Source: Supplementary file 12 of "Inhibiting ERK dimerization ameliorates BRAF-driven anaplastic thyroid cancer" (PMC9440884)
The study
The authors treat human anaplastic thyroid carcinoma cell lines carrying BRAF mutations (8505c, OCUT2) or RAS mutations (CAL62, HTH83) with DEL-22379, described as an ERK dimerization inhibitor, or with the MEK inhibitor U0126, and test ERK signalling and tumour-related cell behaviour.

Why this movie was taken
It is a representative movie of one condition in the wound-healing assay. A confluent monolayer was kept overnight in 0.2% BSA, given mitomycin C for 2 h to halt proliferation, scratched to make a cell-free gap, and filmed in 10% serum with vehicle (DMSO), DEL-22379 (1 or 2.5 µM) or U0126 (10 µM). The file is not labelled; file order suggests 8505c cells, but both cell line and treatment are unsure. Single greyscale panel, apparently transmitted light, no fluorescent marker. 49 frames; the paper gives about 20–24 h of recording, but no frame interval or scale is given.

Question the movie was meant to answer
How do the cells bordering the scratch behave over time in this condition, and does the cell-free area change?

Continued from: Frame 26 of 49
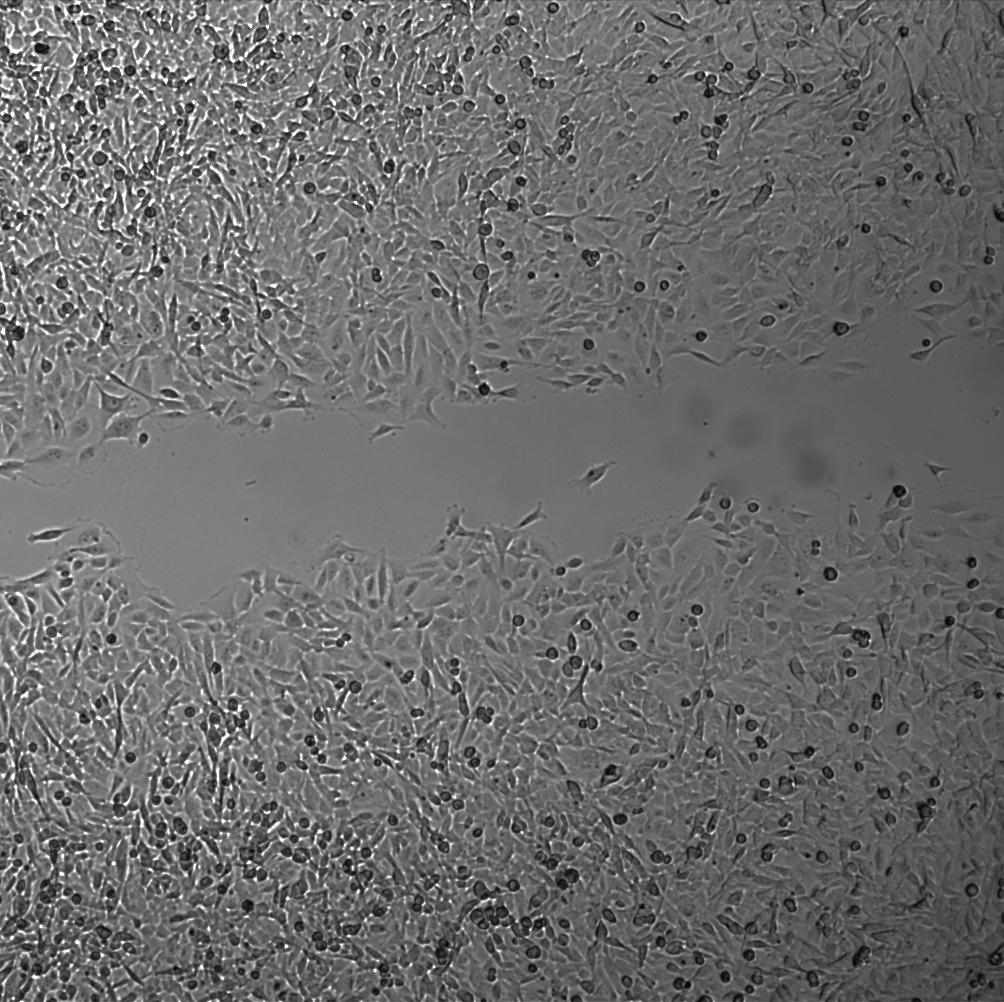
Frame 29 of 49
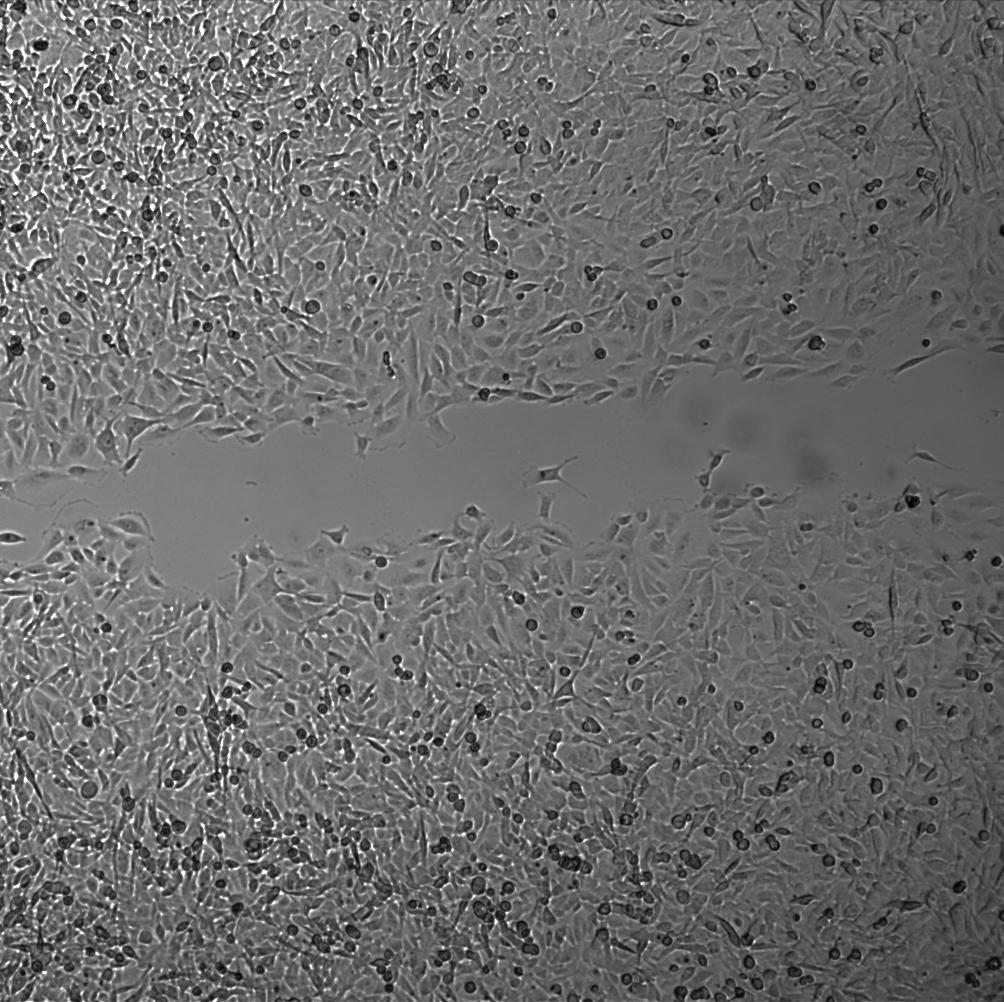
Both carcinoma sheets keep migrating, and much of the gap narrows by roughly a tenth to a quarter. Near the large dark clump, opposing thin lamellae are almost touching, but no lasting bridge is clear. The lagging lower stretch again moves little while groups on either side push past it, so it is now a notch that may fill partly from its flanks.

Leadership keeps turning over. The lower star-shaped leader compacts as neighbours draw level, and the narrow spindle beside it separates just ahead of the sheet. Upper border cells there advance behind fans, whereas farther along several lie parallel to the edge, where gain is small. The isolated cell branches yet travels more than one cell length along the gap, in the same direction as before and faster than either front moves across. It therefore holds a direction without neighbours, but that direction does not help close the wound.

At the lower margin, two rounded cells flatten again, another reversible rounding. A close rounded pair, perhaps the one noted earlier, moves toward the gap and begins to spread; daughters re-attaching is possible, but division remains unproven for that pair.

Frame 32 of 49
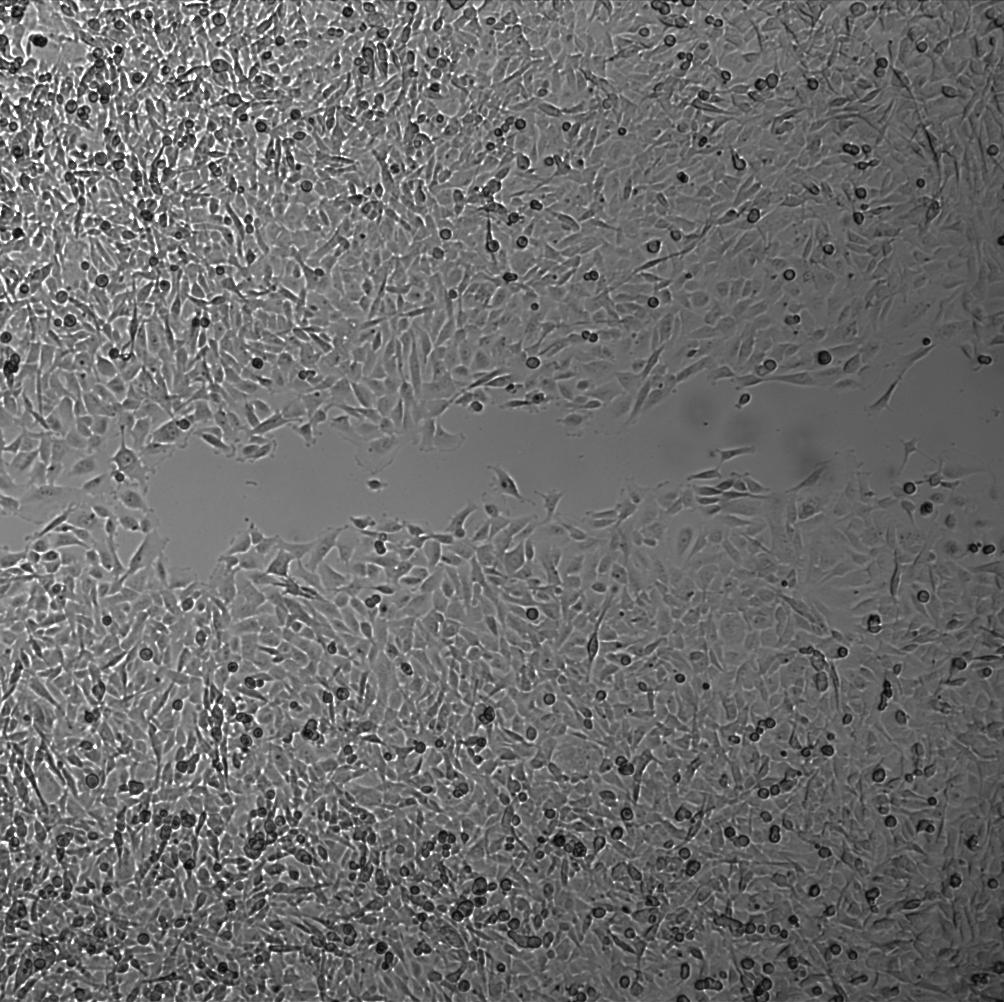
The two carcinoma sheets have met at the end near the large dark clump. Spread cells from both sides now span the former gap there, leaving only a small bare pocket. Contact probably damps the opposing lamellae, but it is too early to see whether the junction holds. Elsewhere the gap narrows by about a sixth to a third. The lower notch fills slightly and is becoming the blind end of the remaining wound.

Cells still leave the margins singly: the small upper leader appears to have released and become compact about one cell length ahead, and farther along an upper spindle swings from lying along the edge to pointing across. The isolated cell again travels along the gap.

Just behind the lower front, two cells become close pairs of smaller round cells. One was spread, rounded up, then paired, a sequence that strongly suggests mitosis. This makes division escaping mitomycin C more likely than chance meeting, though migration still accounts for most closure.

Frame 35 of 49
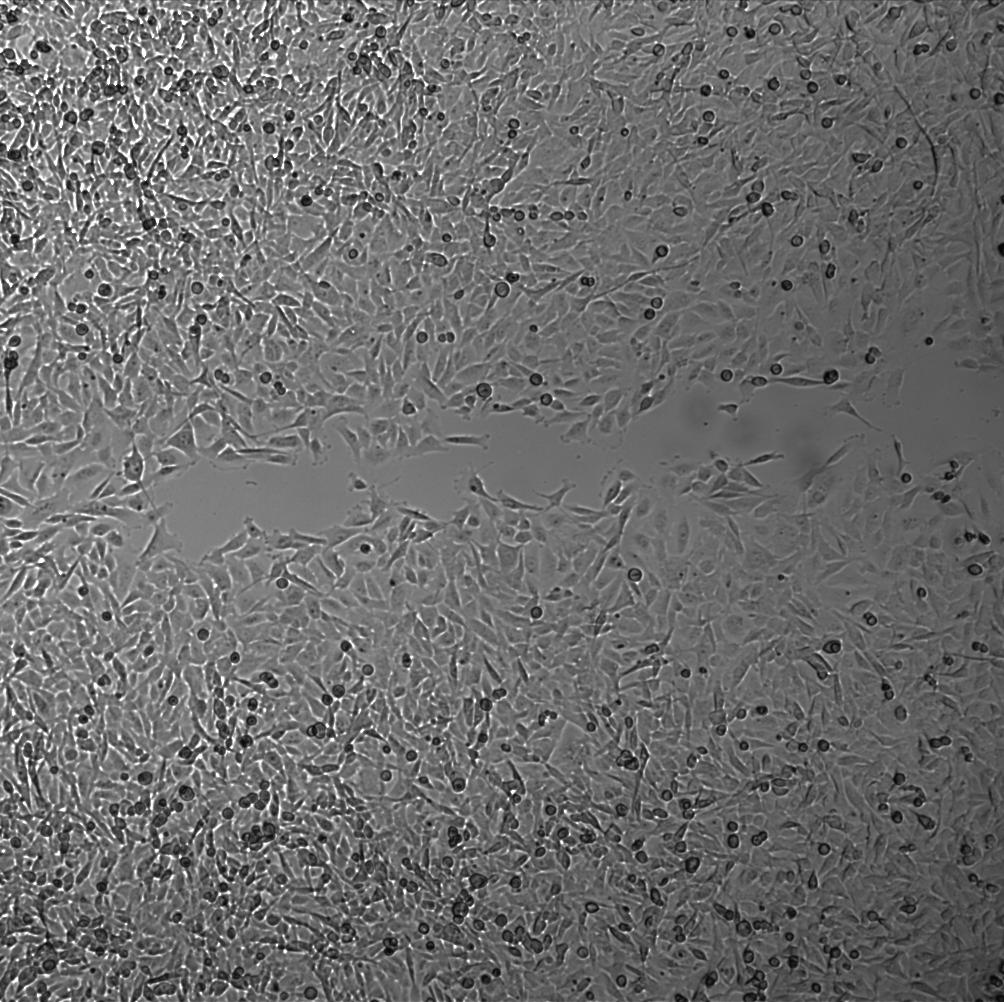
The meeting of the two carcinoma sheets has held, and the small bare pocket there has filled with spread cells. The closed region barely zips along the wound, however. Closure now comes mainly from the middle, where both margins advance and the gap narrows by roughly a quarter to a third. Near the blind end several upper border cells lie along the edge and gain little, while the lower notch fills slightly, partly behind a fan-shaped flank cell.

Single cells are being overtaken. The isolated wanderer keeps its heading along the gap, but the lower front reaches it from behind, because its travel has carried it hardly at all toward the far side. The released upper leader stays small and is met by a protruding lower cell, almost making a second bridge. Farther along, the upper spindle detaches and becomes multipolar, again suggesting weak cohesion.

The close rounded pairs behind the lower front are no longer clear as pairs. At least one has probably flattened, compatible with daughters respreading, though crowding prevents certain tracking. A nearby cell has newly rounded.

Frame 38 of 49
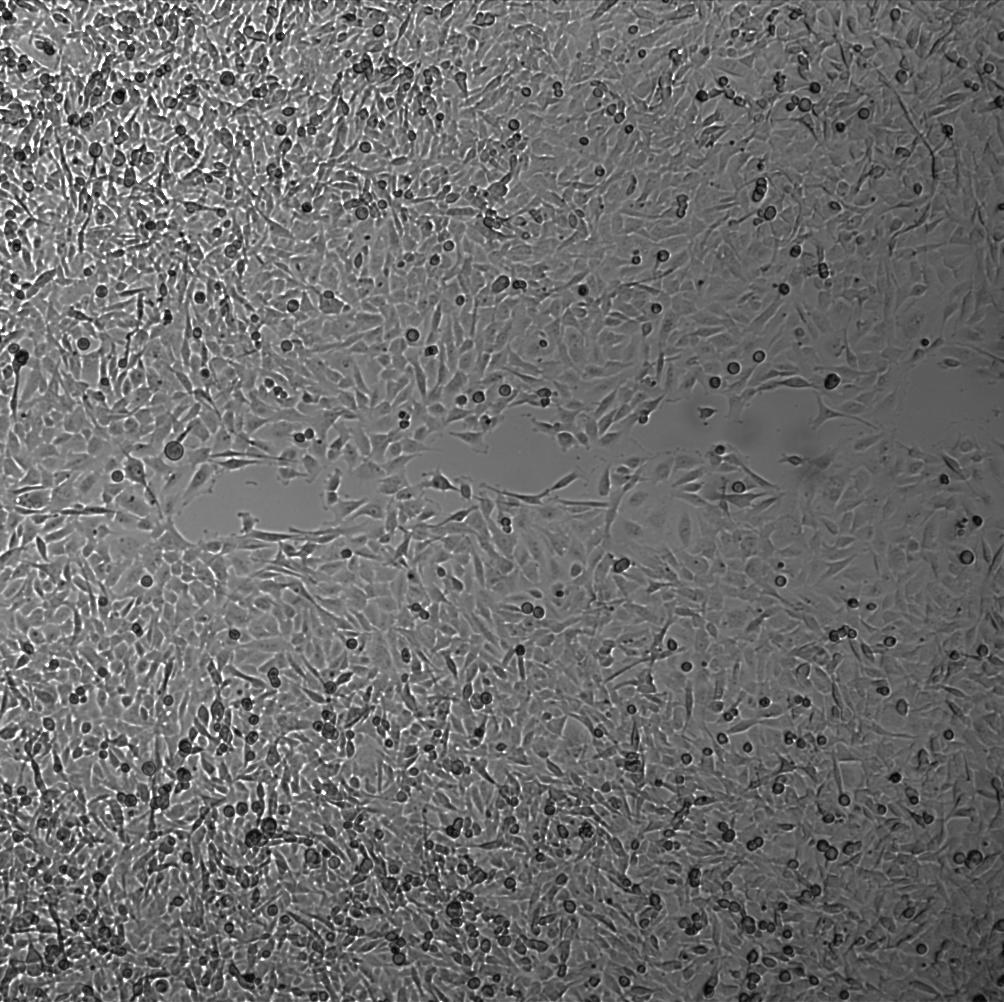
The opposing carcinoma sheets now close the wound mainly by making new contacts across it, rather than by even advance. Cells around the formerly released upper leader have joined the near-contact into a second bridge, cutting off the notch as a closed pocket. Farther along, margins almost touch at two more sites, but open stretches between them narrow little. There, lower border cells lie as long spindles along the edge, so their motion probably adds little to closure.

In the notch pocket, the border beside the former fan-shaped flank cell becomes a smooth, inward-curving arc and moves only slightly. Cells stretched between anchored points, or a contractile actin cable, could produce it; no actin marker separates these.

Just behind the lower front, a rounded cell becomes a close pair that soon flattens, strengthening the case for mitosis despite mitomycin C. A fan-shaped cell near the first bridge rounds up large and stays round, perhaps in mitosis, arrested or dying.

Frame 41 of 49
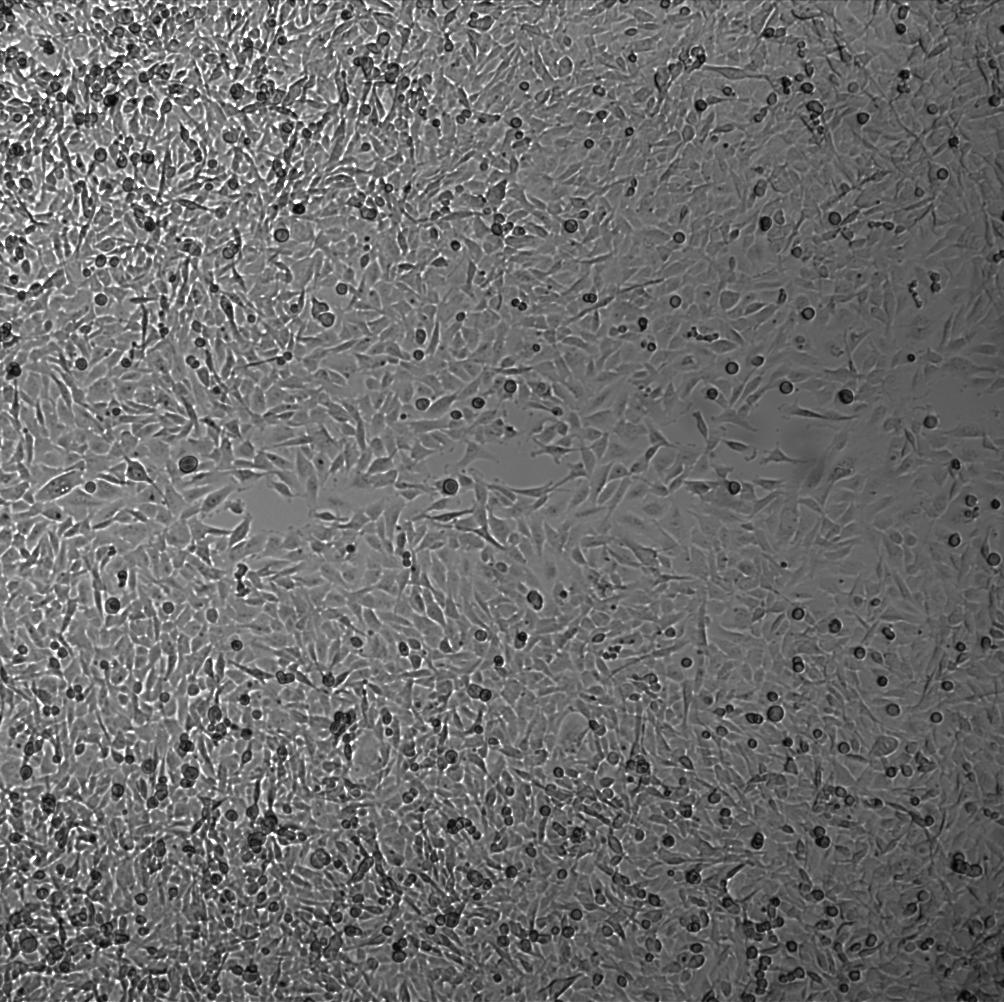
The carcinoma sheets are closing the wound pocket by pocket, and the bare area falls by about half. The notch pocket shrinks most, to roughly a third: upper border cells crawl in beside the first bridge, and the second bridge broadens. The smooth arc breaks up as cells beside it change shape and enter the space, while long spindles along its lower edge shorten or disperse. A stable, contracting actin cable is therefore unlikely; crawling and spreading fit better.

Farther along, another near-contact has probably become a bridge, and several separate spindle or angular cells now occupy the next opening, so weakly attached cells help fill the space.

The large cell by the first bridge is still round, making brief normal mitosis less likely than arrest or dying. Behind the notch, another cell rounds up and soon becomes a lobed cluster, perhaps apoptotic blebbing or abnormal division. Similar beaded clusters elsewhere suggest some death, yet closure continues.

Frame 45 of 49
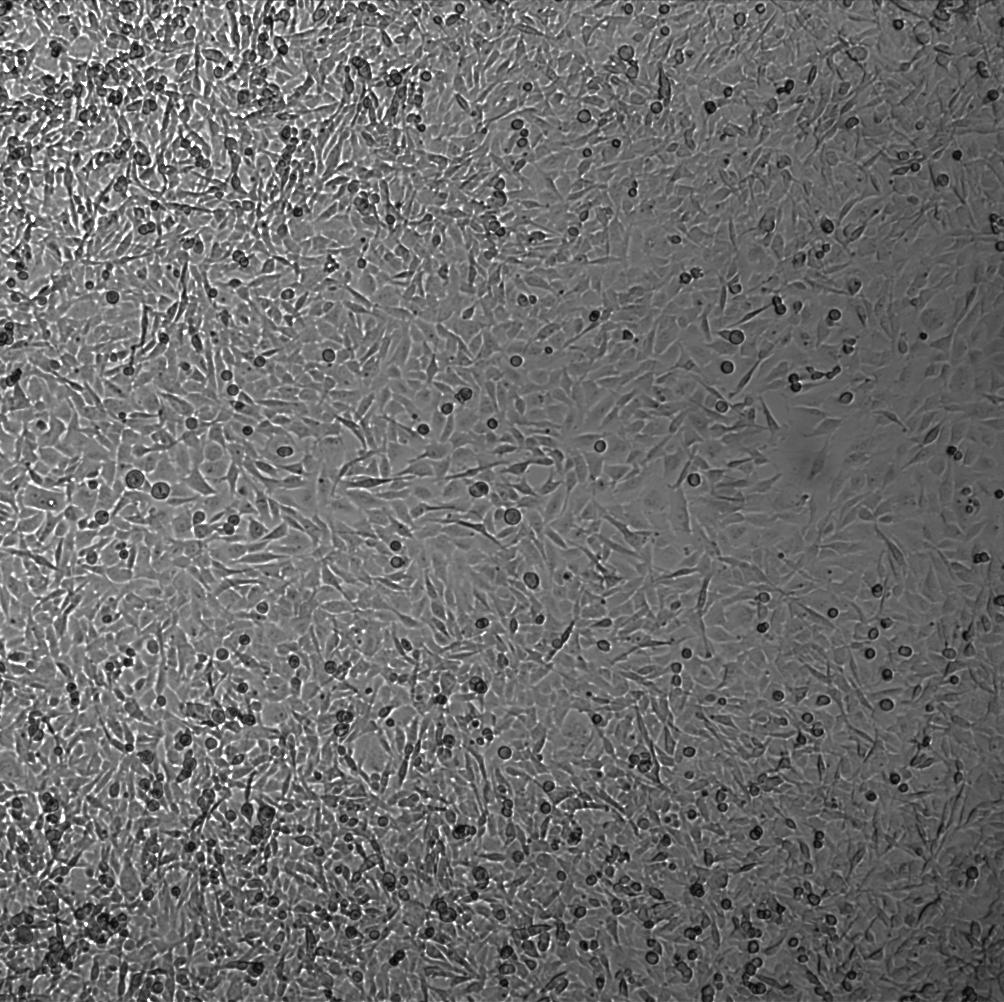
The carcinoma sheets have now merged along almost the whole wound. The notch and middle pockets shrink first to slivers and are then filled, leaving only perhaps a small bare patch in the farther opening. Cells crawl in from several sides, and many settle as long spindles lying along the seam. Edge-parallel cells can therefore fill the last narrow spaces, though I earlier thought they added little. The seam stays thin and less crowded than the sheets behind, with no obvious piling up, so cell-cell contact is probably restraining protrusion.

Beside the closing notch, a spread cell rounds up and then becomes a close pair of smaller round cells, another sequence suggesting mitosis despite mitomycin C. Near the first bridge, a second border cell rounds up large and remains round. The two large round cells there are unlikely to be daughters, since neither is visibly half-sized; arrest or dying fits better. Whatever the treatment, it permits near-complete closure.

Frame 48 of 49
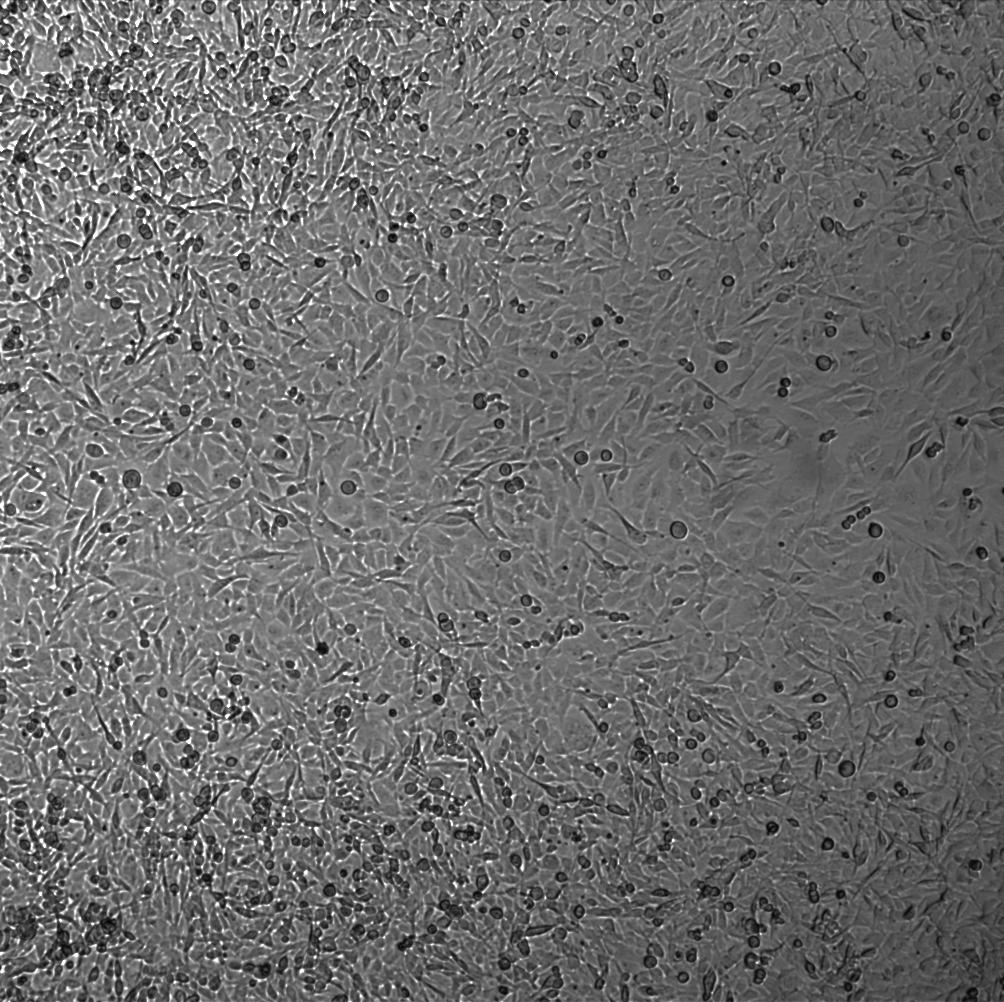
The closed wound is now remodelling as one continuous layer. The long spindles that lay along the middle of the seam at the last note have shortened, turned in several directions or been replaced by flatter, angular cells, so the old margins can hardly be traced there. The junction has held. Cells along it still change shape and place without heaping up, so contact probably limits outward protrusion without stopping motility. A thin, sparse patch remains in the farther opening, but bare substrate and very flat lamellae cannot be told apart there.

Near the first bridge, one large round cell stays round, still favouring arrest or dying. Its neighbour becomes lobed or paired, then a single smaller round body remains; abnormal division or fragmentation could explain this. Other cells round up along the seam, so rounding continues after closure. The treatment permits near-complete repair, but without a control its effect on speed stays unknown.

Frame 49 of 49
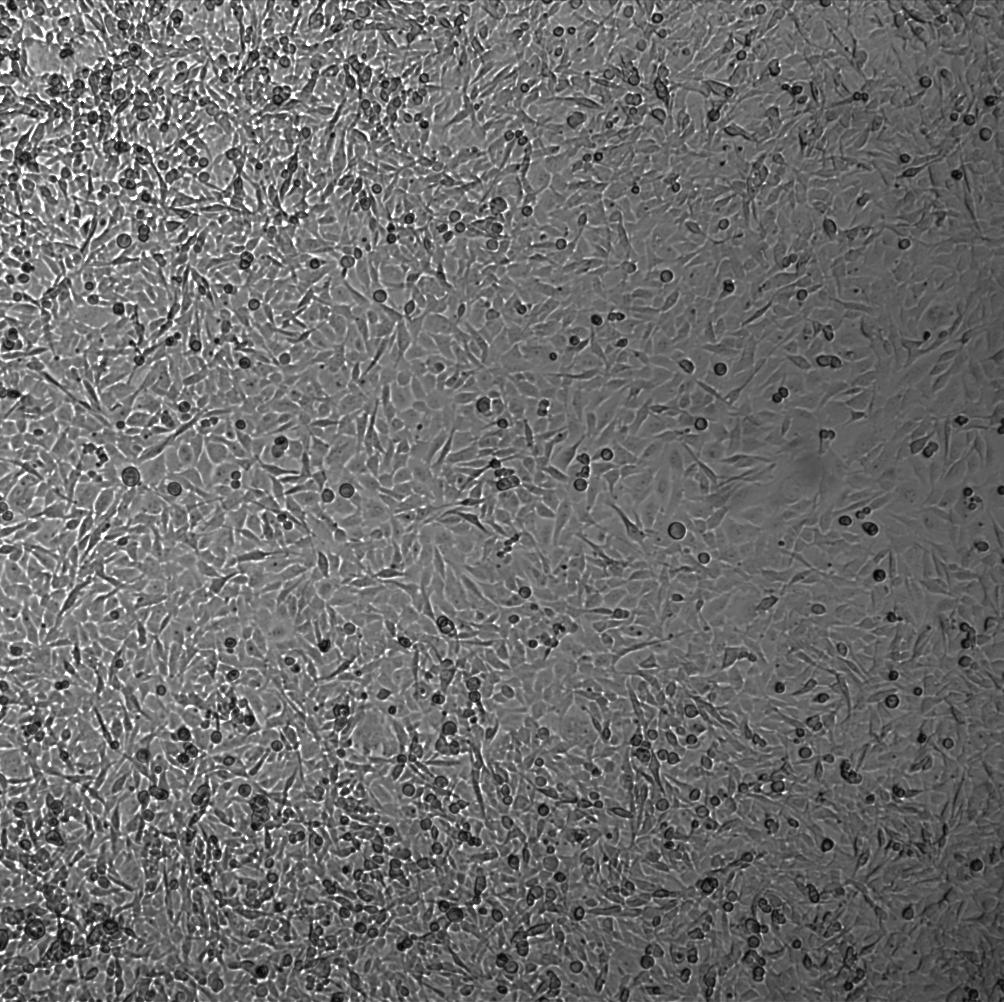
The carcinoma cells keep the repaired wound closed as one motile layer, with no retraction or visible heaping along the former seam. Flat, angular cells and scattered spindles still shift and reorient there. The farther opening stays thin and sparse, so complete closure cannot be confirmed.

Cell turnover is the clearest change. Near the first closed end, a single round cell becomes a close pair of smaller round cells, and farther along a large round cell becomes two touching bodies. Both fit division, so the mitomycin C block was probably incomplete. Close to the first of these, a smooth oval cell gives way to a cluster of small beads, probably apoptotic fragmentation. Several large round cells along the seam do not change, again favouring arrest or dying over ordinary mitosis.

Overall, migration and spreading explain most of the closure, with some probable division and death alongside. Whatever the treatment, it allowed these cells to cross nearly the whole gap, but only a matched control could show whether it slowed them.

